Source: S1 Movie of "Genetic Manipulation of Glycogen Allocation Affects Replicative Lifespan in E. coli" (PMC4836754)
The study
The authors follow single Escherichia coli cells over successive divisions and ask whether a mutation in the carbon storage regulator gene csrA changes replicative aging. A cell's age is counted as the number of divisions since its older pole was formed; at each division one cell inherits the older pole (mother) and the other the newer one (daughter).

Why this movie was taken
It is a basic time-lapse of the csrA mutant (a transposon insertion giving partial loss of function, in an MG1655 background). Cells grow in narrow microfluidic channels, in LB at 30°C. One greyscale view shows nine parallel vertical channels, 1.2 µm wide according to the methods. No fluorescent marker is mentioned for this movie; the exact imaging mode is not stated. Pole ages are unknown at the start. Frames are 5 min apart; the printed clock (hh:mm:ss) runs from 00:00:00 to 18:40:00. Scale bar 3 µm.

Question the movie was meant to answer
How do growth and division of individual csrA mutant cells, and of the cells they produce, change over successive divisions, and does this depend on pole age?

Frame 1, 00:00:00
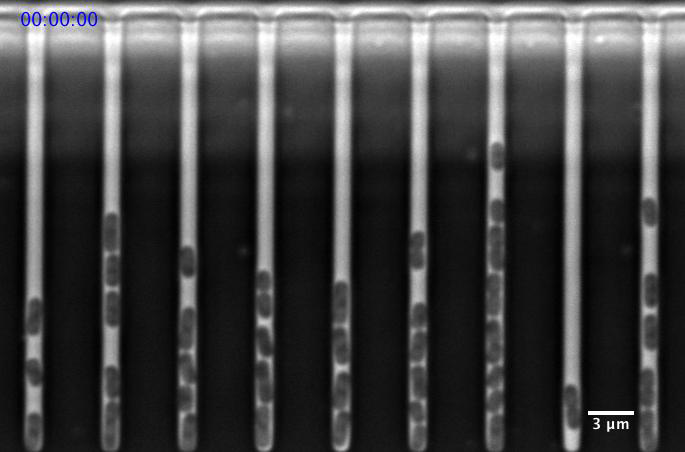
These are rod-shaped *E. coli* with reduced CsrA activity, each confined to a channel about as wide as one cell. CsrA is an RNA-binding protein; in other work it represses glycogen synthesis and gluconeogenesis and favours glycolysis, so this mutant probably stores more carbon as glycogen.

Each rod elongates along its axis, then a septum at midcell splits it, giving each sibling one new pole and one inherited pole. If the channel bottoms are closed and LB enters from the open top, as the layout suggests, the cell at the dead end should keep the same outward pole through every division, while its descendants are pushed toward the exit. That lets the experiment ask whether growth and division falter as this pole ages.

At present the channels are sparsely filled, with one to about eight cells each and clear medium between many of them, so growth has not yet packed the files. The cells are short, roughly 2 to 3 µm, which probably means they were loaded from a dense, slow-growing culture, though one frame cannot show growth rate. A few narrow at midcell, as in the leading cell of the sixth channel, consistent with a division in progress or just completed. The lone cell in the eighth channel sits slightly off the dead end. No pole has a known age yet.

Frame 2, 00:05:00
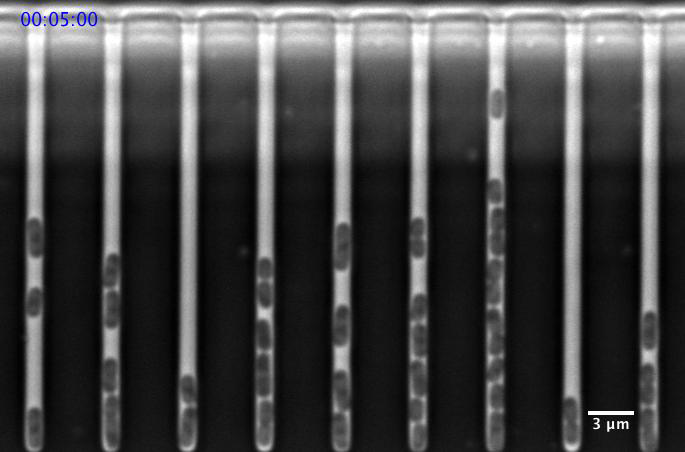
Leading cells are leaving the channels much faster than growth could push them. The third channel has lost its outer three cells, the ninth its outer two and the second its outermost one, all into the medium stream if the top is open as assumed. Other loose cells have drifted: the outer two in the first channel moved about 5 µm toward the exit, while the lone cell in the eighth moved roughly 1 µm inward. Opposite directions suggest thermal jostling in loosely filled channels, perhaps with some flow. Swimming is less likely, since CsrA activates flagellar genes in other work.

Growth itself is modest but visible. Dead-end cells in the first and third channels have lengthened by roughly a tenth, and the tight file in the fourth has edged outward. These cells are metabolically active, but no division is clearly completed. Except perhaps in the eighth channel, the deepest cells have kept their places, so those lineages remain trackable.

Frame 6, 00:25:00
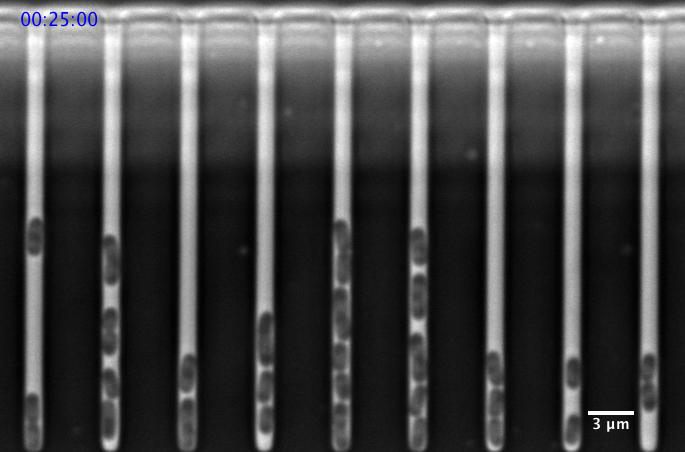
The surviving cells are now well into exponential growth and dividing. The leading cell of the fifth channel lengthened steadily from about 3.1 to 4.2 µm in 20 minutes and is narrowing at midcell. The dead-end cell of the first grew by about a third and is also constricting. Sustained, such rates would double a cell in roughly 45–50 minutes, so reduced CsrA has not stopped wall synthesis or septation here.

The eighth channel gives the first clear division: its lone cell pinched at midcell, then split into two siblings about 2 µm long, now separated. FtsZ-guided septum synthesis probably drives this, leaving each sibling with one pole of known birth time.

Cell loss still outpaces growth, with the seventh file falling from about nine to three. My remark that deep lineages remain trackable was too confident: the ninth channel's remaining cell, now constricting, sits well off the dead end and may not be the original, and the fourth's deepest cell has also lifted away.

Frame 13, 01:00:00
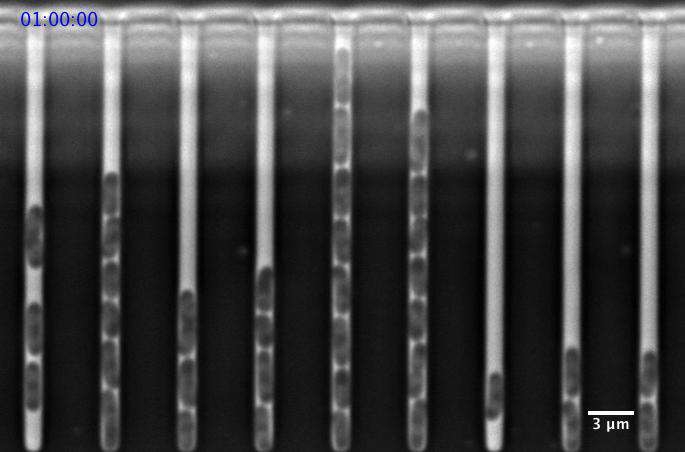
Growth and division now outrun loss, so the files are filling: about 28 cells have become 36, despite two leaving the seventh channel around 30–35 min. The dead-end cells of the first and third channels and the outermost cell of the fourth have divided, while the fifth and sixth channels each show a net gain of two cells. Each elongating rod pushes its outer neighbours, closing gaps and carrying the front of the fifth file almost to the exit. Its leading cells probably look paler because of optics near the opening, since they keep their outlines.

The first channel's outermost cell lengthened from about 2.4 to 4.1 µm, consistent with the earlier 45–50 min doubling estimate. Both siblings in the eighth grew from about 2 to 3.2 µm, showing no obvious pole-linked difference after one division.

Seven deepest cells now sit at the dead end; those in the first and seventh channels remain displaced by 2–2.5 µm and could still be lost.

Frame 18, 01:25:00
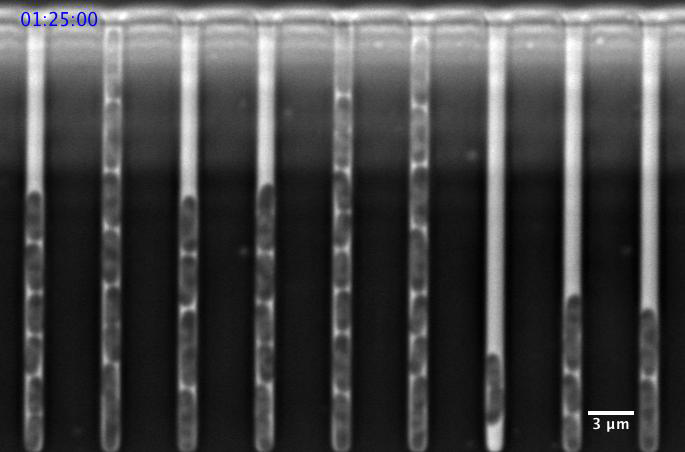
The files are lengthening quickly, but division lags behind elongation in several cells, so average cell size is rising. The six cells of the second channel extended their file by about half without a completed division, and its deepest cell reached about 5.6 µm, compared with 2 to 3 µm at loading. This fits recovery from slow growth: in other work, *E. coli* shifted to rich medium speed up mass synthesis first and division later. Most files imply doubling times of about 40–48 minutes, slightly faster than my earlier estimate.

Divisions raised the count from 36 to 42 despite three cells being pushed out of the fifth and sixth channels. All three cells in the first channel divided, and its file now reaches the dead end, leaving only the seventh channel's cell displaced.

In the eighth, the inner sibling has split while the outer, about 4.9 µm long, has not. Their growth was similar, so this is a difference in division timing. Both siblings inherited poles of unknown age, so it says nothing about aging.

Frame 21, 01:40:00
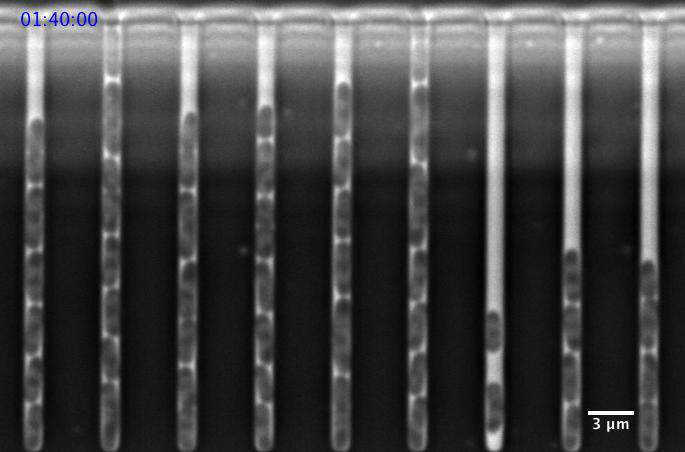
Division is now catching up with elongation, as expected in cells adapting to LB. Many of the long cells have split: both deepest cells of the second channel, the dead-end cells of the fourth and sixth, and the lagging outer sibling in the eighth. The ninth channel's two cells have also divided or nearly so. About ten divisions against five cells expelled from the second, fifth and sixth channels raise the count from 42 to roughly 47.

The intact files lengthened by about 30% in 15 minutes, a doubling time of 36–42 minutes, so growth is still quickening slightly. The first channel's six cells, having just divided, only elongated.

Some septa look off-centre, giving siblings of about 2.3 and 3.7 µm at the front of the fourth file. Min oscillation normally centres division, so imprecise placement in unusually long cells is possible, but these are few cases.

The seventh channel's cell has split, but its deeper sibling remains about 1 µm off the dead end.

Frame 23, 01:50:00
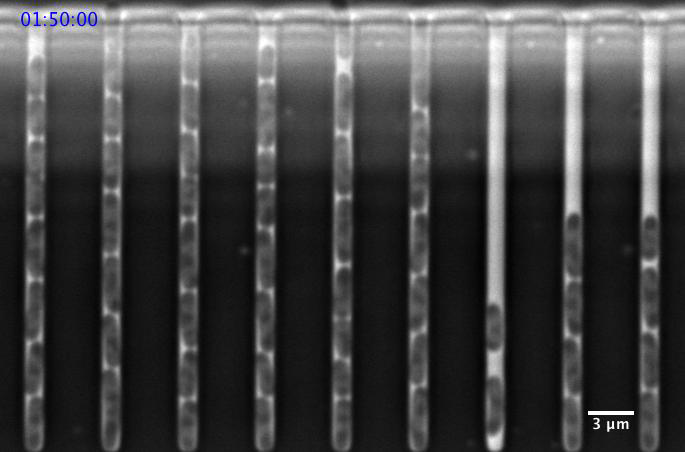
Growth has settled into a steady pace, and the longest cells are the ones dividing. The intact files of the first, fourth and eighth channels lengthened by about 18% in 10 minutes, a doubling time near 40 minutes, so the earlier quickening has probably levelled off.

Roughly eight divisions against two cells expelled, from the second and sixth channels, raise the count from 47 to about 53. The third channel went from four long cells to seven, and its 5.5 µm dead-end cell split almost evenly. The shorter cells of the seventh, eighth and ninth channels only elongated. This fits division being tied to growth achieved, as in the "adder" behaviour known from other *E. coli*, but the second channel's dead-end cell is still undivided at about 5.3 µm.

The fifth channel's dead-end cell split unevenly, keeping about 3.5 µm against 2.5 µm for its sibling. One such case cannot be assigned to pole age or to CsrA. The seventh channel's deeper cell remains displaced.

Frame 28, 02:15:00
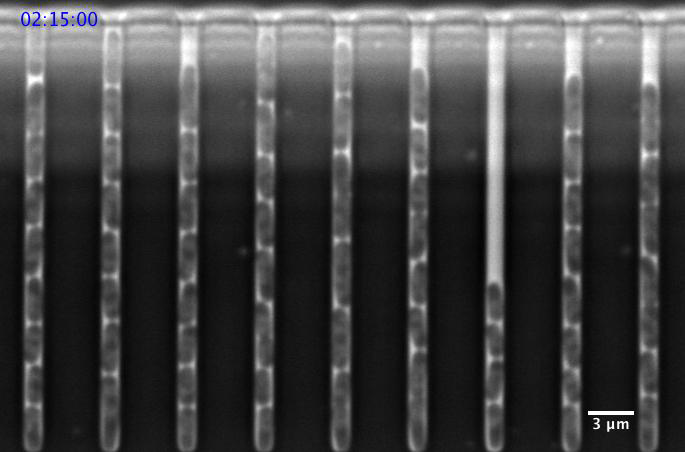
Growth holds steady at a doubling time of about 38–40 minutes, and division now keeps pace in most lineages. The eighth file lengthened from about 15.5 to 24.6 µm while its four cells became eight, splitting nearly together around 02:05–02:10. The earlier lag between its inner and outer branches has therefore almost vanished, as expected if cells correct timing differences through size.

Timing is less regular elsewhere. The second channel's dead-end cell reached about 7 µm before splitting unevenly, keeping the larger part, and the sixth's is undivided at about 6.6 µm. Septation is probably lagging there, since elongation continues. The fifth's unequal siblings both lengthened by roughly half without dividing, so neither shows slower growth linked to its pole.

Outer cells keep being expelled, yet roughly 64 remain. The seventh channel's two cells have become four, and elongation has apparently pressed the deepest against the dead end, so all nine channels now have a seated cell.

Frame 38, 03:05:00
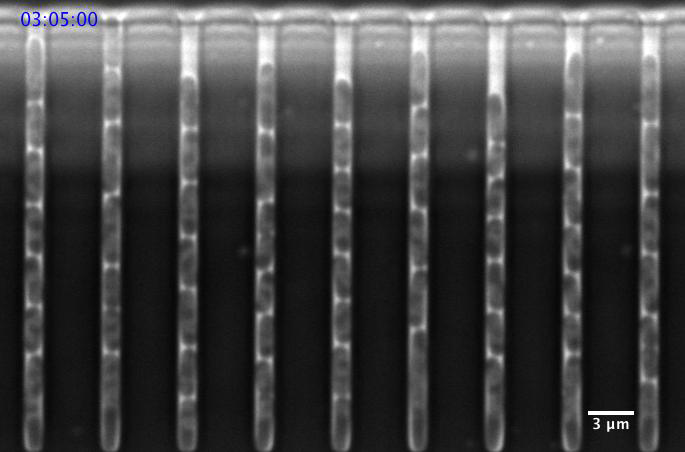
The population has become a continuous-turnover system: cells keep elongating and dividing, but full files push their outer cells into the medium, so about 60 remain despite a whole generation of growth. Only the seventh file had room, and it lengthened from 11 to 23 µm, a doubling time near 46 minutes. That is slightly slower than my 38–40 minute estimate from other files.

The deepest cells have become polar. The 1.5–2 µm nearest the dead end is now darker and smoother than the rest, a difference absent at 01:25 and faint at 02:15. Division also lags there. In the first, fourth, seventh and eighth channels, the deepest cell has grown from about 3 to over 6 µm without clearly dividing, while its neighbours are mostly 2.5–3.5 µm. Elongation continues, so septation is probably what lags.

This lag is not universal: the third channel's deepest cell split near 02:55, and the fifth's appears to have divided twice. The sixth's divided around 02:25, yet has already regrown to about 8 µm. Material collecting at the inherited pole, conditions at the closed end or uneven earlier divisions could explain the lag; position and pole age cannot be separated here.

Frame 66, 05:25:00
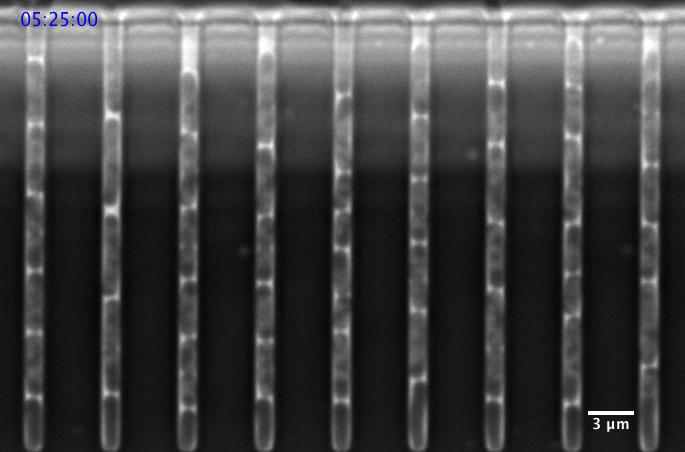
Growth is now failing selectively at the dead end. Most channels end in a short cell of about 2.7–3.6 µm, darker and smoother inside than its grainy neighbours. These are not simply newborns. The fifth and eighth channels' deepest cells last divided near 03:40, those of the first, second, third, fourth and seventh between about 04:20 and 04:45. In the first, second and fourth, the deepest cell has since gained only about 0.3 µm in 45 minutes, roughly one doubling time, and the fifth's about 0.5 µm in 95. The adjoining cells meanwhile kept elongating, dividing and moving outward.

The polarity and division lag noted at 03:05 therefore preceded a growth arrest, after some intervening divisions. Arrest in several channels fits an old pole reaching a limit, though local depletion at the closed end is not excluded. With CsrA reduced, stored glycogen could collect at that pole and exclude the chromosome, leaving a cell unable to grow; neither is labelled here. In other work on wild-type *E. coli* leaving exponential growth, glycogen builds up at the old pole over divisions and displaces the nucleoid (PMC12706056).

The sixth and ninth channels end in longer cells, 4.6 and 5.5 µm. The sixth's divided only at about 05:10 and the ninth's has not yet split, so their arrest is unclear. Elsewhere cells are mostly 4–6 µm, longer than before, so about 55 fill the files.

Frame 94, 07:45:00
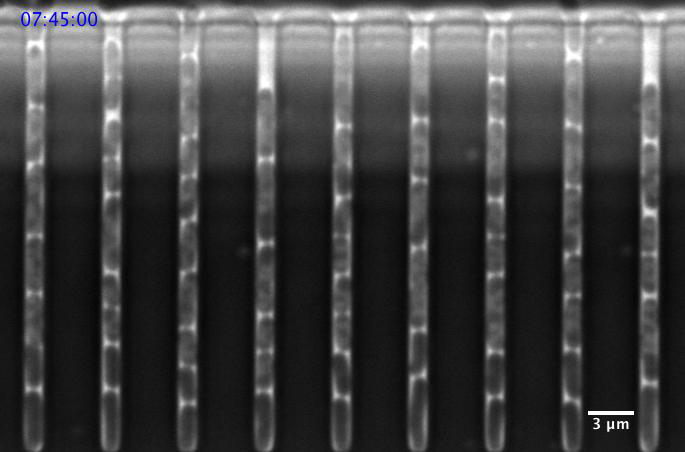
Growth arrest at the dead end has become durable and is spreading one cell outward. Over 140 minutes, enough for about three doublings, most deepest cells gained only 0.2–0.5 µm and none visibly re-entered the cycle. The sixth channel's 4.7 µm cell was therefore already arrested. The ninth's was not: it divided by 05:50, leaving a short inner cell that then stalled.

Beside them, the second, fifth, sixth, seventh and eighth channels now hold another dark, smooth cell about 3 µm long; the second channel's has barely grown since 06:35. Farther out, cells still grow fast: after losing its outer cells, the second file refilled to near the exit within 25 minutes.

The smooth region grows over generations before it stops a cell. In the first channel, the next cell divided at about 05:40, 06:25 and 07:20, keeping its inner pole each time, while the smooth part at that pole spread from roughly 1 µm to about 3 µm. It is now smooth only in its inner half, as is the ninth's. Such polarity suggests material, possibly glycogen, collecting at the older pole, to be partitioned by division into a non-growing inner cell and a growing outer one. Local depletion explains this polarity less readily, but position and pole age remain confounded.

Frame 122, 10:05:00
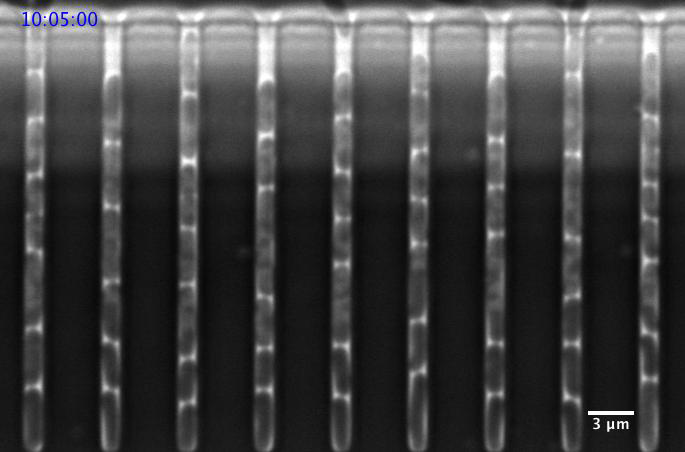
Arrest has now fixed the two innermost cells in eight channels, while fast growth continues just outside them. Over 140 minutes, most dead-end cells changed by no more than about 0.2 µm, and the smooth second cells noted earlier gained only about 0.1–0.4 µm without dividing.

The polarity seen at 07:45 has played out as suggested. In the first and ninth channels, the half-smooth cell divided (at about 07:55 and 08:30), leaving a smooth inner cell near 3 µm. The first's then grew only to about 3.8 µm in two hours; the ninth's barely grew, from 2.8 to 3.0 µm. Asymmetric inheritance of pole-associated material, possibly glycogen, would explain this. The eighth channel's third cell split at about 09:35–09:50, so a third inner cell may be next to stall there.

The fourth channel is the exception: its second cell kept elongating and dividing at a similar depth until 10:00, so local depletion alone is a weaker explanation, though not excluded. The second channel's outer cells regrew after a loss near 08:45, doubling in roughly 45–50 minutes. Its third cell now looks smoother toward its inner end, perhaps also about to stall.

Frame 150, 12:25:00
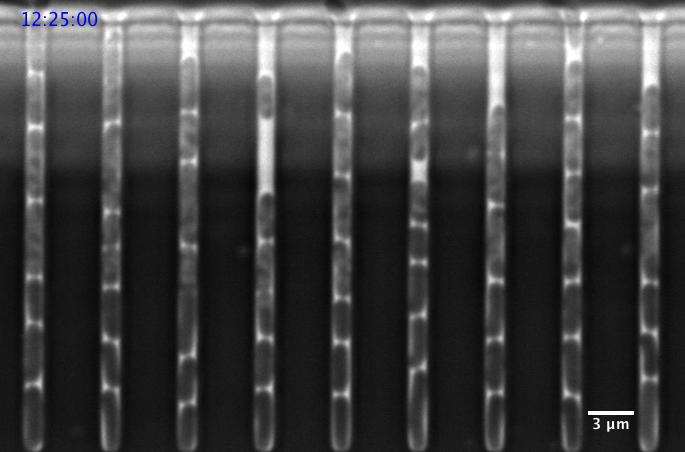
Arrest has advanced by another cell, so six channels now end in three smooth cells that have stopped dividing. The innermost two barely changed, most by 0.2 µm or less, over 140 minutes. In the second and sixth channels, the third cell divided by about 10:30, leaving a smooth inner cell near 3 µm that gained only about 0.5 µm in two hours. The fifth's did so at about 11:00, the ninth's and seventh's by 11:25, joining the eighth's. The first's, split at 12:05, is too recent to call arrested.

The third channel's third cell is about 7 µm long and appears smooth only in its inner half. Repeated polarity supports asymmetric inheritance of accumulated material, possibly glycogen.

The fourth's second cell has grown only from about 2.6 to 3.3 µm since dividing at 10:00, where a cycling cell would have doubled about three times, so the exception I cited against depletion no longer holds. An advancing boundary also fits outer cells consuming nutrients first. Those cells remain vigorous: after losses, the ninth's growing portion refilled its channel within 25 minutes, doubling in roughly 45 minutes.

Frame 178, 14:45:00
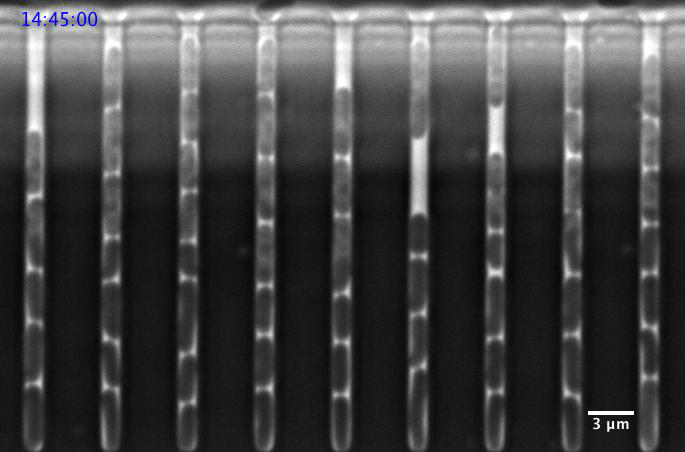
Arrest now reaches the third cell from the closed end in all nine channels and is starting on the fourth. Most third cells gained only 0.2–0.5 µm in 140 minutes without dividing, and dead-end cells barely changed but kept intact outlines. The third channel's half-smooth cell divided at about 12:35, leaving a smooth inner cell that slowed to a near stop close to 5 µm. Arrest therefore follows inheritance of the smooth region better than any fixed cell length. In the seventh, the smooth fourth cell stayed near 2.5–2.8 µm from 14:00.

The sixth channel weakens the depletion explanation. Its growing outer cells separated, leaving the fourth cell against several micrometres of clear medium for about two hours, yet it grew only from about 2.4 to 2.8 µm, while cells at similar depth in other channels kept dividing. That medium lies behind a detached cell that still elongates, so it reaches the pocket only past that cell. A pole-inherited defect, possibly glycogen build-up, fits better, though nutrient levels were not measured.

Outer cells remain vigorous: the fourth channel's growing portion lengthened by more than half in the last 25 minutes, a doubling time near 40 minutes.

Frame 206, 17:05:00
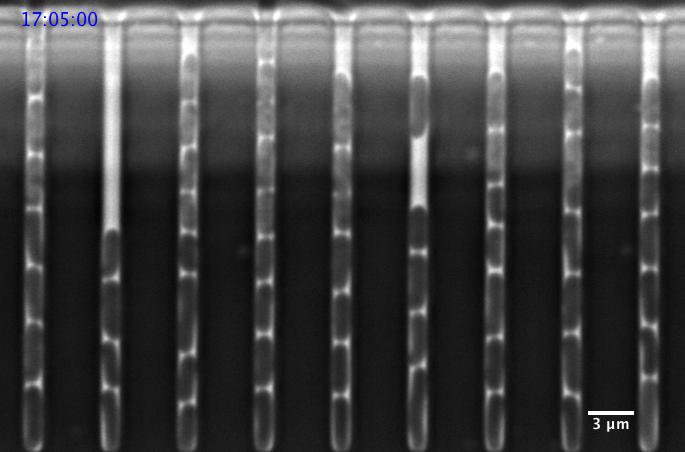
Arrest has advanced to the fourth cell in most channels. In the second, third, sixth, seventh and ninth, the fourth cell gained only about 0.2–0.6 µm in 140 minutes without dividing. In the first, a cell near 7 µm, smooth in its inner half, divided at about 16:15, and its smooth inner daughter then stayed near 3.7–3.8 µm. The fourth channel lags: its fourth cell kept dividing until about 16:40.

The sixth channel gives the strongest case yet against depletion. A separated cell near the exit, smooth at its inner end, lost its outer product by 15:40, and the remaining inner product then stayed near 4 µm for 85 minutes with medium on both sides. An inherited defect fits better, though injury is possible.

In the second channel, a compact dark body appeared near the fifth cell's inner pole at about 15:20 and enlarged until all the outer cells were lost between 16:45 and 16:50. The cell divided twice meanwhile, near 15:35 and 16:15, and the body stayed both times with the daughter that kept the inner pole. It may be an inclusion, possibly glycogen or aggregated protein. It did not stop growth, but it shows directly how a polar body passes down one line of descent.

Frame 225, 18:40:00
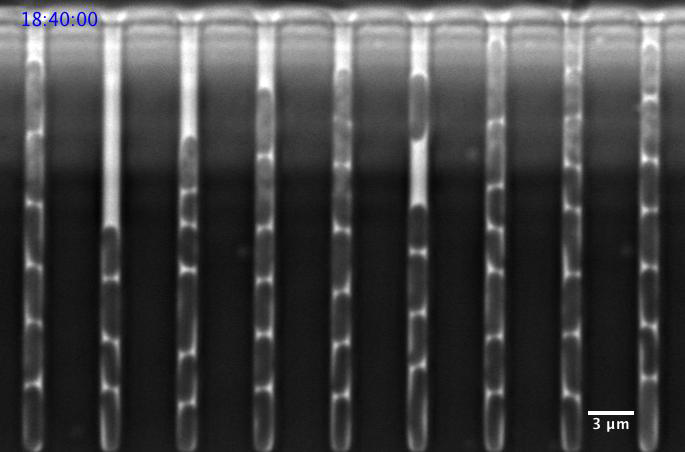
Arrest now includes the fourth cell in all nine channels and has begun on the fifth. The fourth channel's lagging fourth cell gained only about 0.4 µm in 95 minutes. Fifth cells in the seventh and ninth gained about 0.1–0.4 µm without dividing. Outer cells stay vigorous: the third channel's growing part lengthened with a doubling time near 40 minutes.

The second channel no longer contains a growing cell. Its outermost cell faced open medium throughout, yet gained only about 0.2 µm, so ongoing starvation is unlikely to hold it back; irreversible damage from earlier depletion remains possible. The sixth channel's detached cell also stayed near 4 µm.

Each arrested cell probably acts as a new dead end. Its outer neighbour keeps the same inner pole through successive divisions until it stalls too. Over the movie this advanced one cell every 1.6–6 hours, typically about 3.3, or four to five doublings. That fits pole-linked accumulation, possibly glycogen. Position and pole age remain coupled, however, and no *csrA*⁺ control is shown here. In a companion wild-type movie, GlgA-GFP, which marks glycogen, also collects at the dead-end pole and some dead-end cells stall, but the labelled zone reaches only about 2–6 µm after 15 hours, so the mutation probably speeds up a process wild-type cells share.

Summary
Each channel holds a file of *csrA* mutant rods that elongate, divide near midcell and push outer descendants into the medium. The deepest cell keeps one pole against the closed end. Cells first recovered from slow growth: by 02:15 doubling took about 38–40 minutes, with division catching up after elongation. By 03:05 files were full, many deepest cells were elongating without timely division, and their inner 1.5–2 µm had turned darker and smoother. By 05:25 most dead-end cells had divided down to about 2.7–3.6 µm and were stopping growth. Arrest then moved outward, reaching second cells in many channels by 07:45, third cells in all nine by 14:45, and fourth cells in all nine by 18:40. Before stalling, several cells were smooth only in their inner half, and division left a smooth, non-growing inner cell beside a growing outer sibling. Growing outer cells still doubled in about 40–50 minutes. Reduced CsrA raises glycogen synthesis in other work (PMC6333774), which could underlie the smooth region, but nothing in this movie identifies the material.

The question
Partly answered. Cells holding the inner pole through successive divisions first divide late in several channels (03:05), then arrest (05:25 onward), while outward-displaced descendants keep growing. Half-smooth cells dividing asymmetrically (07:45–08:30, 12:25–12:35) support a pole-linked defect. The second and sixth channels weaken simple depletion, because cells next to clear medium stayed arrested (12:30–18:40). However, starting pole ages are unknown, depth and pole age are coupled, and earlier depletion could leave lasting damage. Arrest advances one cell per 1.6–6 hours, typically 3.3; in the seventh, first and fourth channels the second cell's lineage divided three, five and eight times after the first cell was cut off, so lifespan varies. This movie has no *csrA*⁺ control. In the companion GlgA-GFP movies, the labelled zone reaches 9–14 µm after 10 hours in the mutant but only about 1–3 µm in wild type, where a few dead-end cells also stall. The mutation therefore probably speeds up a shared process.

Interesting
1. The smooth region appears at the inner pole hours before arrest, grows over several divisions, and is then confined to one sibling. It may be glycogen excluding the chromosome; the polarity is clear, its identity an inference. Companion movies of the mutant show GlgA-GFP filling such inner cells and the DNA label Hns-GFP largely lost from them. In wild-type cells leaving exponential growth, glycogen gathers at the old pole and displaces the nucleoid (PMC12706056). Deleting *glgA* or *glgC* in the mutant would test whether glycogen causes the arrest.

2. Dead-end cells keep intact outlines for about 13 hours after arrest. They could be dormant, possibly drug-tolerant, or dead without lysis. The persistence is certain, viability unknown. Propidium iodide, a membrane-potential dye, antibiotic challenge and recovery outside the channel would distinguish these.

3. Arrest advances one cell at a time, as if each stalled cell makes its neighbour's inner pole the next to age. I am fairly confident of the sequence, less so of the cause, since a spreading nutrient gradient could look similar. In the second channel a dark body stayed with the inner-pole cell through two divisions, which shows such inheritance directly, though that cell kept growing. Channels open at both ends, or reversing a file so that old poles face the medium, would separate pole age from depth.

